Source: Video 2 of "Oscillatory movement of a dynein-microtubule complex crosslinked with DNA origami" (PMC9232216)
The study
The authors build a simplified in vitro model of part of a cilium or flagellum. It contains taxol-stabilised microtubules made from porcine brain tubulin, outer-arm dynein extracted from Chlamydomonas flagella (wild type), and rod-shaped DNA origami that links neighbouring microtubules through flexible tethers and immotile mutant kinesin heads. There are no radial spokes, central apparatus or ring of nine doublets.

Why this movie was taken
Most complexes stick to the glass along their whole length, so the authors looked for ones held at only part of it. Here the complex is attached to beads (avidin-coated, 200 nm) and one end is free in solution. It is a single fluorescence view; the signal is rhodamine-labelled microtubules. The paper does not say in the text what the large bright spot is. The solution contains caged ATP, released by 50 ms UV flashes at recorded frames 16, 19 and 21 (the figure legend says 16, 18 and 21). Recorded at 100 ms per frame; frames appear to be repeated in the file. The printed clock runs from 1 to 7 sec. Scale bar 2 µm.

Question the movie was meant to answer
What, if anything, happens to the shape and position of a partly held complex when ATP is released?

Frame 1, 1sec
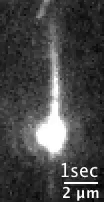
The complex is straight and at rest, with its dyneins probably bridging neighbouring microtubules in the strongly bound, nucleotide-free state, since this first frame precedes the ATP flashes. Each outer-arm dynein is expected to hold one microtubule by its tail and grip another by its stalk. From other work, ATP releases that grip and drives repeated steps toward the minus end, so the microtubules slide past each other. In a cilium, the basal anchorage and interdoublet links restrain sliding and turn it into bending. Here the DNA origami, tethered to immotile kinesin heads, stands in for those links. Uncaging ATP will test whether dynein and passive links alone can bend the free part, without spokes, central apparatus or nine-doublet ring.

The microtubules extend about 5–6 µm from a saturated mass that probably marks the held region, though its identity is not given and it is far wider than one 200 nm bead. The shaft dims toward its free end, which could mean fewer microtubules there, or a tip out of focus or blurred by thermal motion. Only rhodamine-tubulin is visible, so dynein, links and microtubule polarity are inferred. A short filament beyond the tip appears separate and may serve as a local position reference.

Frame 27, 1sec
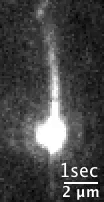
The complex has made no active bend, and none is expected, because its ATP is still caged; its free distal half is wavering, probably under thermal forces. The outer part leans to one side by about 0.3–0.4 µm from its first position, returns almost to straight, then leans the same way again, while the proximal shaft and held mass stay put. At its furthest the tip is about 0.5 µm off the line of the proximal shaft. This supports an anchored base and a mobile end, and "at rest" in the earlier note should mean no directed motion, not stillness.

Known microtubule stiffness predicts thermal tip excursions of roughly 0.1–0.2 µm about the mean for a single cantilevered filament this long, so no motor work is needed. A tightly cross-linked bundle should move less, so the dim tip may contain few or weakly coupled microtubules, though slow flow could also push it. Each recorded exposure is shown three times and no flash brightens the field, so these first ten exposures are a baseline without released ATP. Dynein-driven bending would need to exceed this wobble. All its leans are already to one side, so leaning that way is not in itself a sign of motors. The neighbouring filament's near end also shifts slightly, making it a poorer reference than the held mass.

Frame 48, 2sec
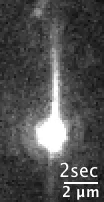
The complex receives its first ATP at the end of this interval, but it shows no directed, dynein-driven bend yet. The whole background brightens in the last two exposures, as expected if the first 50 ms uncaging flash was split between them. Until then the free distal half keeps fluctuating under thermal forces. The tip leans to the same side as before, recovers over about three exposures, leans again as the flash begins, and ends almost straight, covering about 0.3–0.5 µm near its end while the proximal shaft and held mass stay put. These reversals, much like the earlier ones, fit a thermally driven elastic filament better than motors pulling steadily one way. The tip and the neighbouring filament's near end do not move together, which argues against drift or uniform flow.

The shaft straightens in the second half of the flash. ATP should loosen dynein's grip within milliseconds, so this could be a first response, but the filament also returned almost to straight without ATP. Straightening alone is therefore not evidence that ATP has released dynein's grip.

Faint fluorescence continues beyond the mass, in line with the shaft, so the mass may hold the microtubules partway along their length rather than at one end.

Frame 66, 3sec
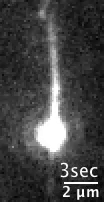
The complex receives the second and third doses of ATP, and its free half becomes steadier and easier to see, though it makes no large bend. The background brightens once early in the interval and again in a pair of exposures later, the signatures of the two flashes. From the second flash on, the tip first shifts about 0.2 µm toward the neighbouring filament, then stays within about 0.1 µm, whereas before the first flash it ranged over about 0.3 µm. The proximal shaft and held mass remain fixed.

The lean is smaller than those seen without ATP, so it is not by itself a motor-driven bend. The lost wobble is more informative. Cycling dyneins that pull on neighbouring microtubules against the origami links could stiffen the bundle, although no sliding is visible.

The neighbouring filament's end moves by about 0.3 µm in the opposite direction, nearly closing the gap, so contact or entanglement could steady the tip instead. The outer shaft also brightens for most of the interval before dimming again, even after allowing for the flash light. It probably swung partly into focus or blurred less, rather than gaining microtubules.

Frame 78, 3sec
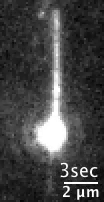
The complex leans once more and then becomes straight and sharp along its whole length, in the first half second after the last ATP flash. The tip first partly recovers, then swings over two exposures until it lies about 0.5 µm off the straight line. It returns fully to straight in one exposure, while the held mass stays put. A lean of this size and side also occurred before any ATP was released, so it does not yet show motor work.

The straight state is the newer feature. The outer half lines up with the proximal shaft, where earlier it usually rested to one side. Dyneins with ATP may have changed the balance of shear between the microtubules, so that the bundle straightened, or letting go may have allowed elastic recoil. No sliding is visible. At its furthest, the tip reached the neighbouring filament's end, which barely moved, so brief sticking and release also remains possible.

The shaft is now bright to its tip and appears about 0.3 µm longer. In-plane bending shortens it far less, so it probably tilted back into focus. That weakens the earlier idea that the dim tip holds few microtubules.

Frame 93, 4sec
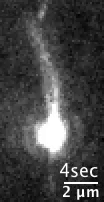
The complex now bends far beyond thermal wobble, strongly suggesting that dynein is shearing microtubules against restraints. It stays straight and unusually still for about half a second, its tip ranging over only 0.1–0.2 µm, then swings about 1.5 µm within roughly 100 ms while the held mass stays put. The swing comes about one second after the last ATP flash, and nothing like it occurred before the flashes. Curvature concentrates about 2 µm from the mass, leaving the outer shaft fairly straight at about 20°.

If neighbouring microtubules lie about 50 nm apart, this bend requires only about 20 nm of relative sliding. Bundles of brain microtubules packed with Chlamydomonas outer-arm dynein slide at about 35 µm per second (PMC11496786), so this is easily within reach. The preceding stillness may mean that many dyneins were bound, stiffening the bundle before collective stepping, though surface contact could also quiet it.

The tip bends to the same side as before and passes beyond the neighbouring filament, whose near end barely moves, weakening the sticking explanation. A second strand beside the proximal shaft could be microtubules splaying as they shear, or motion blur. The outer shaft dims, probably through blur or tilt out of focus.

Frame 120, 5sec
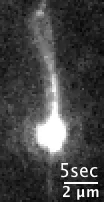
The complex holds its bend for about 0.9 s and then starts to release it, probably as dyneins sustain sliding tension against the links until enough of them let go. The tip wavers between about 1.1 and 1.5 µm off the straight line, far longer than passive recoil should take. The outer shaft often sharpens, while the held mass stays put.

Two strands now separate by about 0.4 µm near the mass and rejoin farther out, even when the shaft is sharp, so the earlier second strand was probably splayed microtubules rather than blur. The gap is clearest when the tip is furthest out, as if bending and splaying rise together. A gap resolvable by light is too wide for dynein to bridge, so active motors probably act where the strands remain close.

The tip repeatedly meets the neighbouring filament, but the bend persists, and is largest, when a gap opens between them, so steady sticking is not needed. At the end, the outer shaft becomes a dim fan reaching almost to straight and the proximal strands draw together. This is probably recoil within one exposure, though distal splitting could look similar.

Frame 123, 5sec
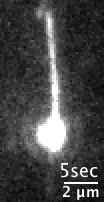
The complex has recoiled to nearly straight, probably because enough dyneins let go for the elastic energy stored in bent microtubules and strained links to realign the bundle. The return takes roughly one exposure, compared with about 0.9 s of held bend, and the held mass stays put. Such speed suits passive recoil against fluid drag, although dyneins pulling the other way cannot be excluded.

The microtubules again form one sharp shaft, bright to its tip, with no visible gap near the mass. The dim fan was therefore motion blur during recoil, and lasting distal splitting is now unlikely. The splaying was also reversible: the links, perhaps with rebound dyneins, kept the bundle together. In protease-treated axonemes, by contrast, ATP makes doublets slide apart; here the shaft has not visibly lengthened.

The tip keeps a lean of up to about 0.4 µm, too small to separate from wobble or residual tension. It lies beside the neighbouring filament's end, which barely moved, so the tip swung back without dragging it.

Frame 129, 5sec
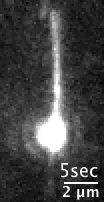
The complex has lost its remaining lean and is essentially back to its starting shape, so the shear behind the large bend has left no visible lasting curvature. The tip barely moves at first, then swings about 0.3 µm to lie within roughly 0.1 µm of the straight line, while the held mass stays put. This favours elastic microtubules and links restoring their alignment over links torn or dyneins rebound in a sheared position, although that rebinding could have held the small lean briefly.

The step is no larger than the wobble seen earlier, so it does not need a second motor event. The outer shaft also looks broader and dimmer, which fits renewed thermal movement within one exposure, or slight tilt out of focus.

The neighbouring filament's end shifts the same way by up to 0.2 µm as a gap opens between them, so brief contact or a little local flow could have contributed. No bend in the opposite direction appears, so an alternating beat is not shown here.

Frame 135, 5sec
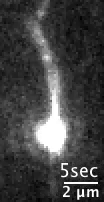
The complex bends strongly a second time, probably because dyneins that let go during the recoil have rebound and resumed sliding against the links. Its tip swings about 1.4 µm off the straight line within one or two exposures, while the proximal shaft and held mass stay put. Just before, the outer shaft dims and a faint haze appears on the side it will bend toward, probably a swing beginning within one exposure, though splaying could look similar.

By recorded frame number the flashes ended well before this, so remaining ATP probably fuels both bends, with their timing set by motor binding and elastic recoil. The bend goes to the same side as before, perhaps because fixed microtubule polarity and dynein placement favour one sliding direction. This supports a repeating bend-and-recoil cycle, but two large bends do not establish a regular rhythm.

Curvature now lies about 3 µm from the mass, farther out than before. The shaft is broad there, from blur or separating strands. The tip again meets the neighbouring filament, whose end moves only about 0.1 µm.

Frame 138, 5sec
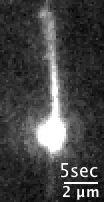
The complex recoils from its second large bend, probably because enough dyneins have let go for the strained microtubules and links to pull the bundle straight. The tip goes from about 1.4 µm to roughly 0.4–0.5 µm off the straight line, while the proximal shaft and held mass stay put. The second bend filled only about one exposure, against about 0.9 s for the first. That fits dyneins detaching at variable times under load, not a fixed-period oscillator, though two cycles cannot settle it.

The shaft 2–3 µm from the mass, broad and dim during the bend, is narrow and bright again, suggesting that blurred or separated strands have realigned. The outer part stays dim and wide toward the bending side, probably because it was still moving during the exposure; brief splaying remains possible. The tip ends close to the neighbouring filament, whose end shifts about 0.2 µm in the recoil direction, so slight drag or local flow is possible. No opposite bend appears.

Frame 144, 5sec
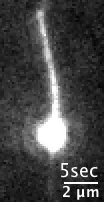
The complex bends a third time to the same side, probably because dyneins rebind soon after the last recoil and again shear the bundle against its links. The outer shaft first becomes two dim limbs, one nearly straight and the other reaching over 1 µm to the side. It then reforms as one sharp shaft with its tip about 0.9 µm off the straight line, while the held mass stays put. The reunion favours a rapid swing within one exposure, with pauses near both extremes, over lasting distal splitting, though brief splaying cannot be excluded.

The final bend is smaller, roughly 10–15°, and spread along the shaft beyond about 1.5 µm from the mass. At 50 nm spacing it needs only about 10 nm of sliding, so fewer engaged dyneins or partial recoil might explain the intermediate shape. The tip now meets the neighbouring filament's end, so contact could also be holding it. Repeated one-sided bending is compatible with polarity-biased sliding, but the wobble before ATP was one-sided too, so the free part may simply be predisposed to bend that way.

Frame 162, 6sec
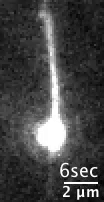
The complex holds its third bend for about half a second, deepening it slightly, and then partly recoils. This fits dyneins sustaining shear against the links until enough let go, although contact with the neighbouring filament may help to hold it. The tip moves from about 0.9 to 1.1 µm off the straight line while curvature sharpens 2–3 µm from the held mass. The shaft broadens and dims at that bend, as it did in the second, so microtubules there may separate slightly or tilt out of focus. The return then takes roughly one exposure and leaves the shaft about 0.5 µm off straight.

The tip overlaps the neighbouring filament's end throughout the hold and is much steadier than in the first bend: the outer shaft stays within about 0.1 µm, where it earlier wavered by about 0.4 µm. A tip resting on or sticking to that filament would behave this way, as would a bundle locked by many bound dyneins. The filament's end also moves slightly outward as the bend deepens, which favours contact. As the shaft recoils, its tip still abuts that end, giving the pair a hooked outline. Contact would not readily explain the fast outward swings. The bend remains one-sided.

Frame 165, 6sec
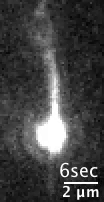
The complex swings out again to the same side before its last bend has fully relaxed, perhaps as dyneins that let go during the partial recoil briefly rebind and slide. Its outer 2 µm or so is now a dim fan, reaching from near the straight line to about 1.5 µm off it, while the proximal shaft stays sharp and the held mass fixed. The outer edge lies well beyond the 0.5 µm lean left by the partial recoil, so the free end must have moved outward, not only back. It probably swept this range within one exposure, as in the earlier fast swings. The fan cannot show where the sweep ended, and microtubules splaying or tilting out of focus could contribute. The shaft starts to curve and broaden roughly 3 µm from the mass, where the second and third bends also formed, perhaps because working dyneins or more compliant links lie there.

The neighbouring filament's end stays near its old place while the shaft sweeps past, so the tip is not firmly stuck to it.

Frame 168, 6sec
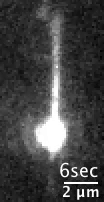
The complex has recoiled to straight, so the shear that bent its outer half has been released, probably because enough dyneins let go for the microtubules and links to realign. The tip now lies within about 0.1 µm of the straight line, while the held mass stays put. The bend 3 µm out is gone and the shaft there is narrow again, so any separation of microtubules was reversible.

No sustained bend followed the last outward swing, which therefore lasted only about one exposure. If dyneins drove it, their engagement ended far sooner than in the first or third bend, which would fit irregular, load-dependent detachment. A rebound or thermal kick of a bundle with few bound dyneins could look the same.

The neighbouring filament's end lies about 0.8 µm from the tip, so no lasting sticking holds the complex. The complex shows no clear opposite bend, consistent with passive, heavily damped recoil.

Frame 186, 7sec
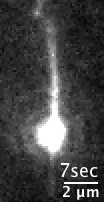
The complex has not made another large bend for more than half a second, probably because too few dyneins are engaged together to shear the microtubules against their links. Its outer half wavers within about 0.3–0.4 µm of straight and is dim and blurred, much as it was before any ATP was released. It then becomes one sharp, straight shaft, bright to its tip, for a single exposure before leaning again to the usual side by about 0.5 µm. The proximal shaft and held mass stay put.

A similar sharp, straight state lasted about half a second before the first large bend, so this could be a brief rebinding of dyneins. The new lean is no larger than those seen before ATP, however, so a thermal swing explains it equally well. The neighbouring filament's end shifts about 0.2 µm the same way, so local flow or light contact may contribute.

This pause is longer than those between the large bends, strengthening the case for irregular motor engagement over a fixed rhythm. The return toward the pre-ATP wobble suggests that uncaged ATP may be diffusing away or being used up, but a single pause cannot show that.

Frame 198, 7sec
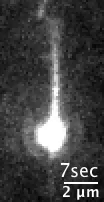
The complex relaxes to straight without developing another large bend, probably because too few dyneins engage together to overcome the elastic microtubules and links. The lean of about 0.4–0.5 µm persists for about three exposures, then most of it disappears in one, leaving the tip within about 0.2 µm of straight, while the held mass stays put. Sudden loss of a small lean could mean that a few dyneins let go, but the wobble before ATP made similar steps, so no motor event is needed. The neighbouring filament's end shifts about 0.2 µm the same way, so local flow or contact may also contribute.

The shaft becomes sharp and bright to its tip partway through, while still leaning, but no stroke follows. A sharp shaft therefore does not by itself mark dyneins rebinding before a stroke; tilting into focus is enough. The tip then dims and broadens, fitting renewed wobble.

Overall, the held complex bent repeatedly to one side after ATP was released and recovered its shape, but with irregular pauses rather than a sustained beat. Its final wobble resembles the pre-ATP state; falling ATP is possible but untested.

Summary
Outer-arm dynein uses ATP to walk along a neighbouring microtubule. When links and an anchorage resist the resulting sliding, the bundle should bend. Only microtubules are visible here, so the motors, links and sliding are inferred.

During clock 1 sec and the first half of 2 sec, before any ATP was released, the complex wavered by about 0.3–0.5 µm, consistent with thermal motion. Three brief rises in background, from the middle of 2 sec to early 3 sec, mark the uncaging flashes. At 3 sec the complex leaned by about 0.5 µm, no more than before ATP, then became sharp, straight and still for about half a second. At 4 sec, about one second after the last flash, its tip swung about 1.5 µm within roughly 100 ms; it stayed bent for about 0.9 s and recoiled at 5 sec. A second bend of about 1.4 µm followed during 5 sec and lasted about one exposure. A third, of 0.9–1.1 µm, lasted about 0.6 s into 6 sec. A further outward swing filled one exposure before the shaft straightened. At 7 sec only movements like the pre-ATP wobble remained, and it ended nearly straight. Dyneins probably engaged together, strained the elastic microtubules and links, then let go, allowing recoil.

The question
The movie largely answers it. The shape clearly changes: the free part bends repeatedly to one side and recovers, while the held mass stays put, so the complex as a whole does not move along. The straight frames at 1, 3 and 5 sec and the bent one at 6 sec show this, and the large swings at 4 and 5 sec show it best. Their size and hold times exceed the wobble recorded before ATP, favouring active bending.

ATP as the cause is well supported in timing. About 1.5 s of unflashed baseline contains no large bend, and all the large bends follow the flashes. Still, this is one complex, there is no flash without caged ATP, and the delay before the first large bend is unexplained. The study's other movies fit: without origami, microtubules slide out of bundles after the flash; with it, a complex held flat on glass barely moves; and a complex held at one end without beads bends and splays after its first flash. Irregular, one-sided bending is shown; a sustained alternating beat is not.

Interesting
1. Bends start and recoil within one or two exposures but last about 0.9, 0.1 and 0.6 s. This could reflect load-dependent, collective dynein detachment. I am sure of the pattern, less of the cause, because the tip often met a neighbouring filament, and the third hold, in steady contact with it, was much the stillest. Faster imaging of isolated complexes, varying ATP and dynein density, would test it.

2. Large bends all go one way, with curvature 2 µm from the mass at first, then about 3 µm. Fixed microtubule polarity and uneven dynein or link placement could explain this, but the leans before ATP went the same way, so a built-in asymmetry of the held bundle could too. Direction is clear; the shift in position is only moderately so. Polarity-marked microtubules with labelled dynein and origami would test it.

3. Two strands separated by about 0.4 µm near the mass during the first bend, most clearly when the tip was furthest out, then closed. Links may let microtubules splay reversibly under load, perhaps disengaging dyneins locally. I am fairly sure they separated, since the bead-free complex also splays where it bends, but not of its role. Two-colour microtubules, with link number or tether length varied, could show whether splaying precedes recoil.

